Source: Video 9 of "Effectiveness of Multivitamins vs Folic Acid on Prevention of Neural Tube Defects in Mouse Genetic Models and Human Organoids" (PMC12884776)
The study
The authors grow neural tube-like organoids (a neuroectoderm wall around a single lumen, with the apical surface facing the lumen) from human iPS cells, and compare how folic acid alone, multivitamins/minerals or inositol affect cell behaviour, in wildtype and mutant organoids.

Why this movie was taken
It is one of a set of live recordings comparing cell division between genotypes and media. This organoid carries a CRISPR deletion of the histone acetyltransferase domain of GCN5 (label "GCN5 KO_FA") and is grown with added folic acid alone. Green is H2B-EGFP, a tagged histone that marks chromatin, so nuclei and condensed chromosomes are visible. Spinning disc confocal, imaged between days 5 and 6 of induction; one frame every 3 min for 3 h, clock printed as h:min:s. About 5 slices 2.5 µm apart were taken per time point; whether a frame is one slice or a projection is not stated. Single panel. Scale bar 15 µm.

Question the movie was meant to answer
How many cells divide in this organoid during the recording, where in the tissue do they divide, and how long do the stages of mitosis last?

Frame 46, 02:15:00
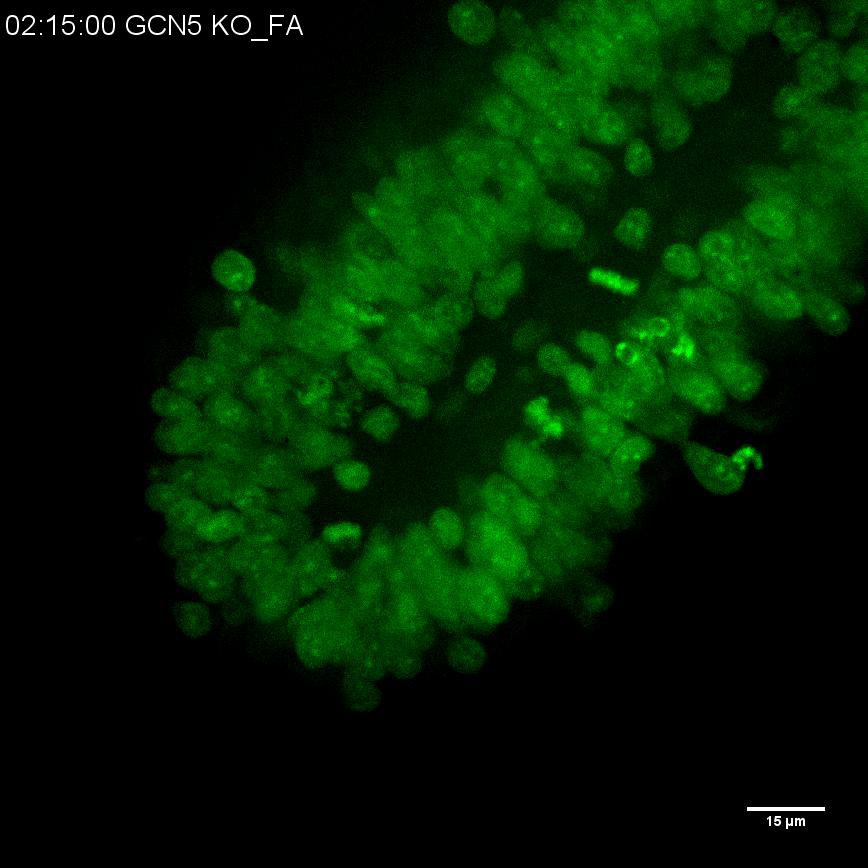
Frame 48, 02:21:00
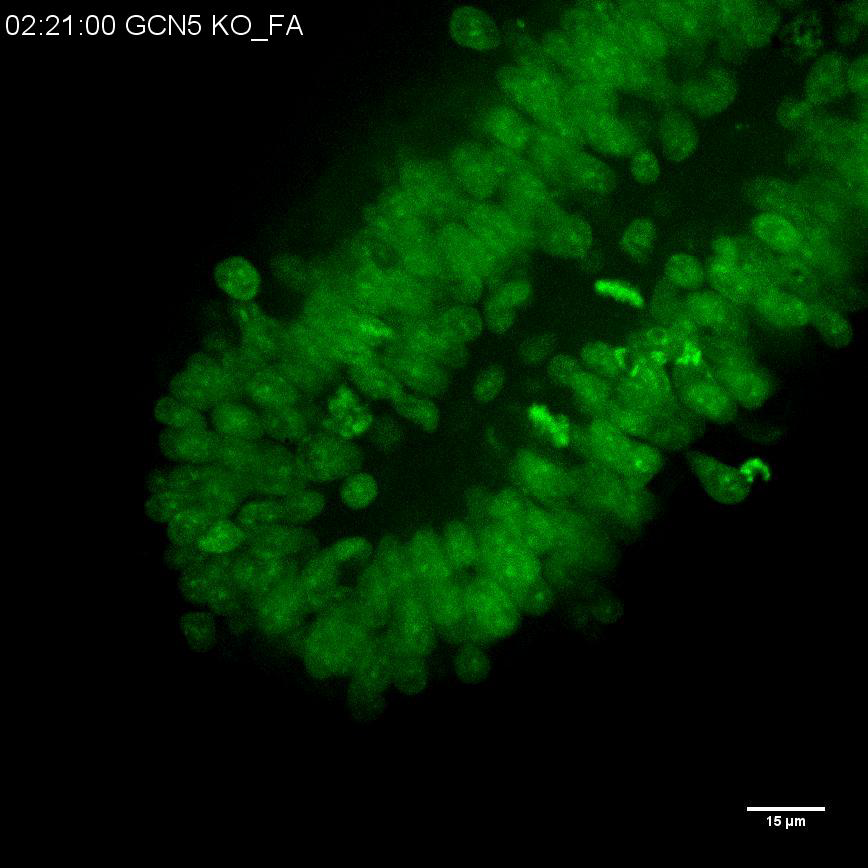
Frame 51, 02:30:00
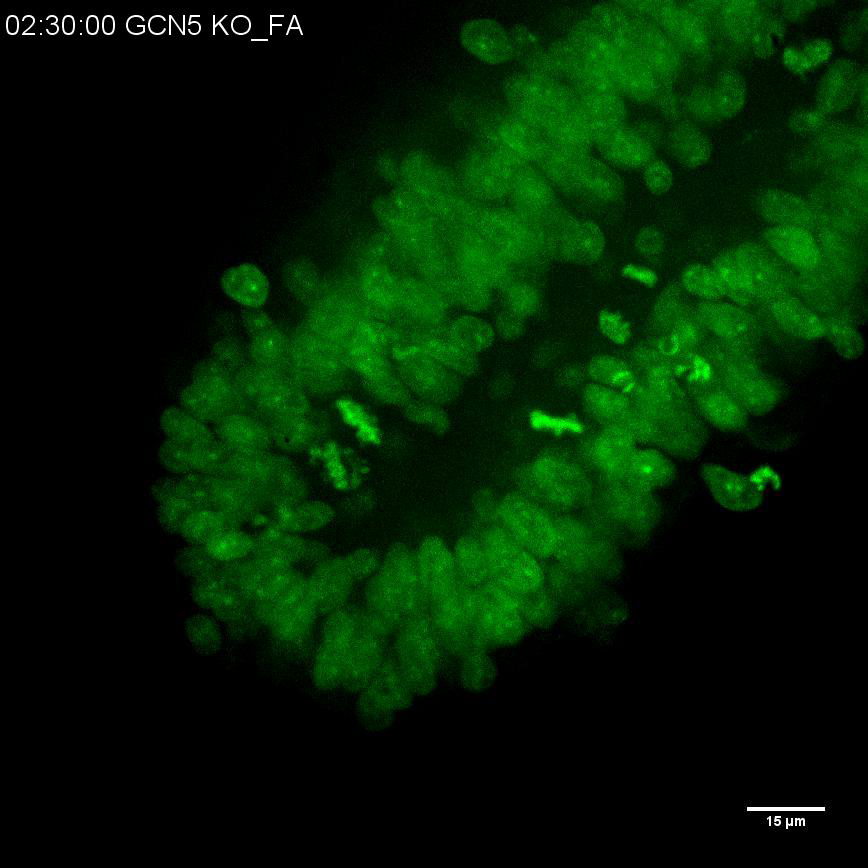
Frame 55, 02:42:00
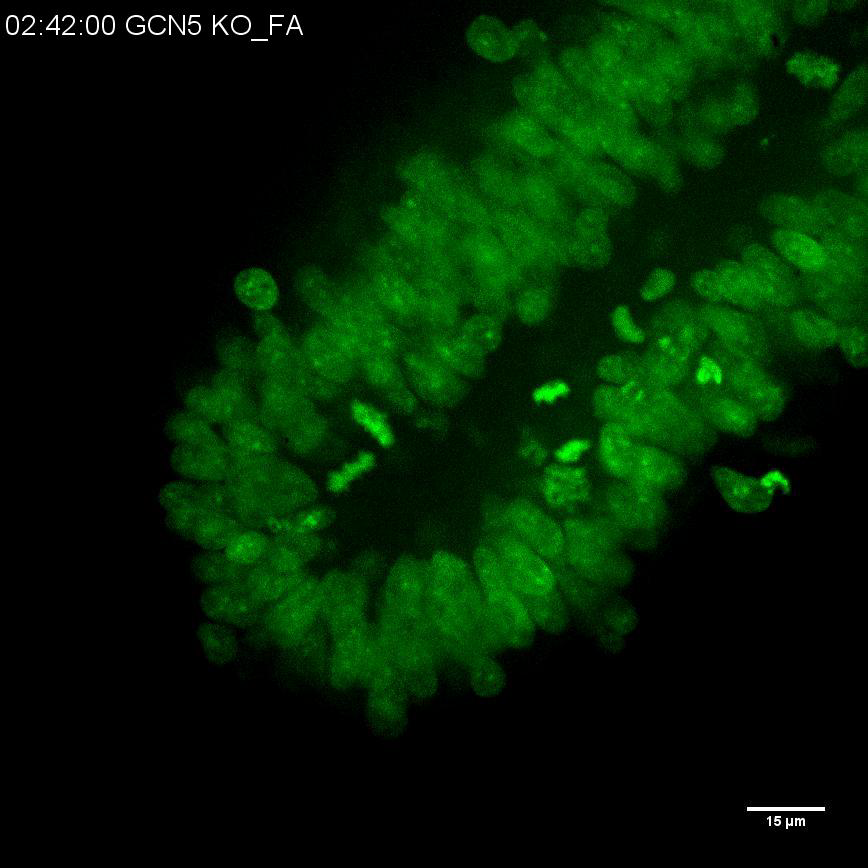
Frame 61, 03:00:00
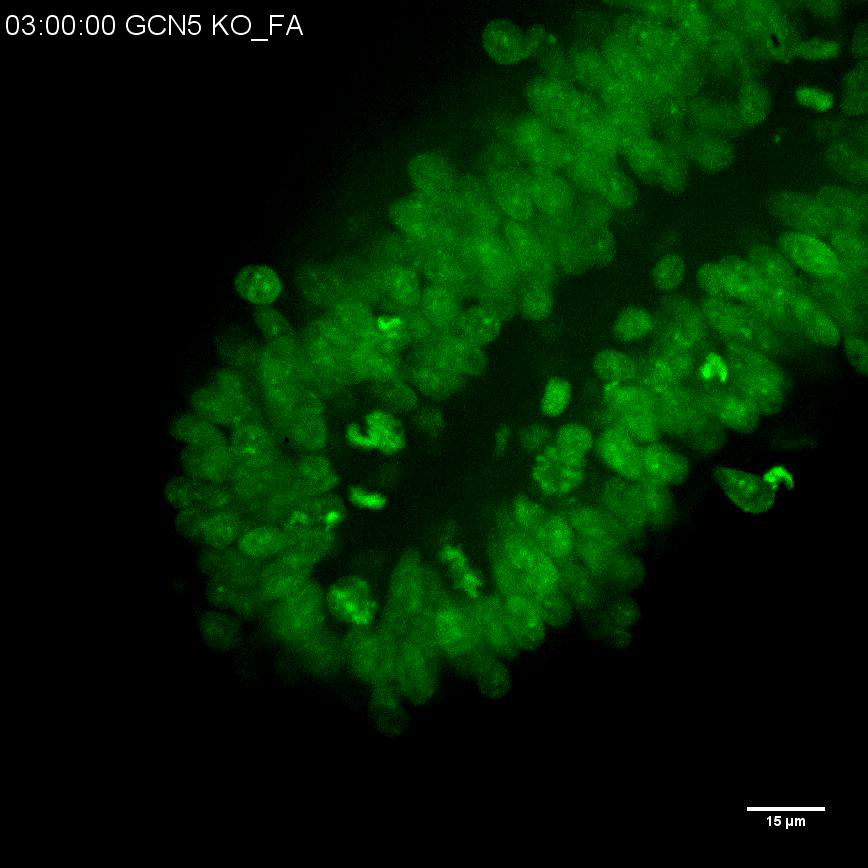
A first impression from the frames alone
Probable tripolar anaphase after a rocking metaphase. Seen: the plate swings by tens of degrees between about 141 and 150 min. At 153 min a side clump sits at one end. By 156-162 min two bright chromatin sets separate, and a third, dimmer set lies to one side, so the three surround an open space. Known: extra centrosomes or split poles can produce multipolar anaphase and aneuploid daughters, and impaired GCN5/PCAF acetyltransferase activity has been linked to excess centrosomes in cultured cells. Inference: a three-poled spindle would explain both the rocking and the three sets. This is one cell, and the third set is dim, so an overlapping cell is a serious alternative.

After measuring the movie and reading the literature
Three chromosome sets, probably two neighbouring divisions overlapping
One dividing cell that seems to split its chromosomes three ways is more likely an ordinary two-way division with a piece of a neighbour's division beside it, because its two main sets are full-sized, the third set does not move outward with them, and one wildtype organoid shows nearly the same picture with the source visible.

In this folic-acid-fed GCN5-mutant organoid, one lumen-facing progenitor (one cell, one event) does show what the first reader described. Its metaphase plate swings about 60 degrees between 147 and 153 minutes. A side bar appears at 153 minutes, and at 156 minutes three chromosome sets surround a dark space. In that frame the third set is almost as bright as the others, so this is not noise, drift or a splice.

The test that would decide, whether the third set shares the cell, cannot be run: there are no z-slices, membrane or centrosome labels. The tests that can be run go mostly against a three-poled spindle.

If one plate were shared three ways, the two main sets should be short of chromatin. They carry 1.23-1.31 times the plate signal, inside the range of about 1.0 to 1.5 from five ordinary bipolar divisions in the same movie, and are larger in area than sets in four of those five. Such single-slice ratios are loose, so this weakens the tripolar reading without excluding it. The third bar also stands apart before the plate splits, stays within 12 pixels from 153 to 177 minutes while the other sets part, and fades as they brighten.

A faint upright rod to the left from 138 to 147 minutes may be the neighbour's plate. This is inferred. The neighbour's other sister set was not identified, the rod could belong to another track, and the haze around it does not show a separate cell.

The best control is one event in one of four other movies, a wildtype organoid with folic acid. There a plate divides, one set touches the left end of the next cell's plate, that cell divides, and three sets surround a space with the third fading. Because that neighbour is in focus, the origin is visible. Nearly the same picture therefore arises without the mutation. Rocking is ordinary too: at least two of six reference cells turn 30 degrees or more and then divide in two.

The paper reports more mitoses, shorter metaphase and divisions shifted into the lumen. Crowding favours overlap (inference). Figures 2, 4, 5 and S8 show no multipolar division. Loss of GCN5 activity gives excess centrosomes in cultured cells (PMC5095585), so a true tripolar division remains plausible at about 12%. The original z-slices at 147-162 minutes would settle it: a bar at another depth with its own sister confirms overlap; one rounded cell holding all three sets restores the tripolar reading.

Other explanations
TRIPOLAR ANAPHASE, about 12%. For: L-shaped figure at 153 min, three similar sets round one space at 156 min, third nucleus rounding by f59-60. Against: full-sized main sets versus 5 references, no outward motion of the third, fading out of step, one wildtype mimic of known source. The mass test probably uses one slice and single-slice ratios vary from 1.0 to 1.5, so it weakens this rival but cannot exclude it. 
LARGE MISALIGNED CHROMOSOME GROUP IN A BIPOLAR DIVISION, about 5%. For: the faint rod seems to approach the plate end in f50-52. Against: 361 px and 47k at f53 is close to a whole set. 
SPLIT SET OR TILTED RING, about 2%. A hollow early anaphase at f16 gives two sets, but here the bar exists before anaphase. 
DRIFT, SPLICE OR DISPLAY FAULT, under 1%. 
ROCKING AS A SIGN OF THREE POLES: not needed. At least 2 of 6 reference cells in this movie turn 30 deg or more and then divide in two: A turns 31 deg in 3 min (f14-15), and the lower cell of C turns about 60 deg in 6 min (f53-55).

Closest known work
Nearest opened: PMC5095585. KAT2A/GCN5 and KAT2B acetylate PLK4; catalytic-dead KAT2A or KAT2A knockdown gives supernumerary centrosomes in human U2OS cells. Same enzyme and a plausible route to tripolar spindles; differs in cell type, fixed centrosome counts, and no organoid anaphase. What would be left as new is only the tripolar anaphase in mutant human neuroepithelium, which is not supported here. Search openings only: PMC3383708 (GCN5 loss in mouse neural stem cells reduces proliferation and brain mass); PMC4930206 (excess centrosomes in mouse neural progenitors after irradiation); PMC2719800 (multipolar spindles common but multipolar anaphase very rare in cancer cells).

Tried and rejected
The prometaphase rosette below as the third set: rejected, because rosette and bar are separate objects at f53-57. Cytoplasmic H2B haze as a cell outline: falls from about 33 to about 25 near x 510-530, so the bar lies at the edge; not decisive. In f50 haze to the right of the faint rod exceeds haze to its left (about 36 against 26), which does not favour a separate rounded cell centred on the rod. The rod 500-520-532 track: kept only as suggestive, since the f51 link is weak. Whole-movie triplet counts (15, 1, 1, 0, 11): not used as rates, since most hits include interphase nuclei.

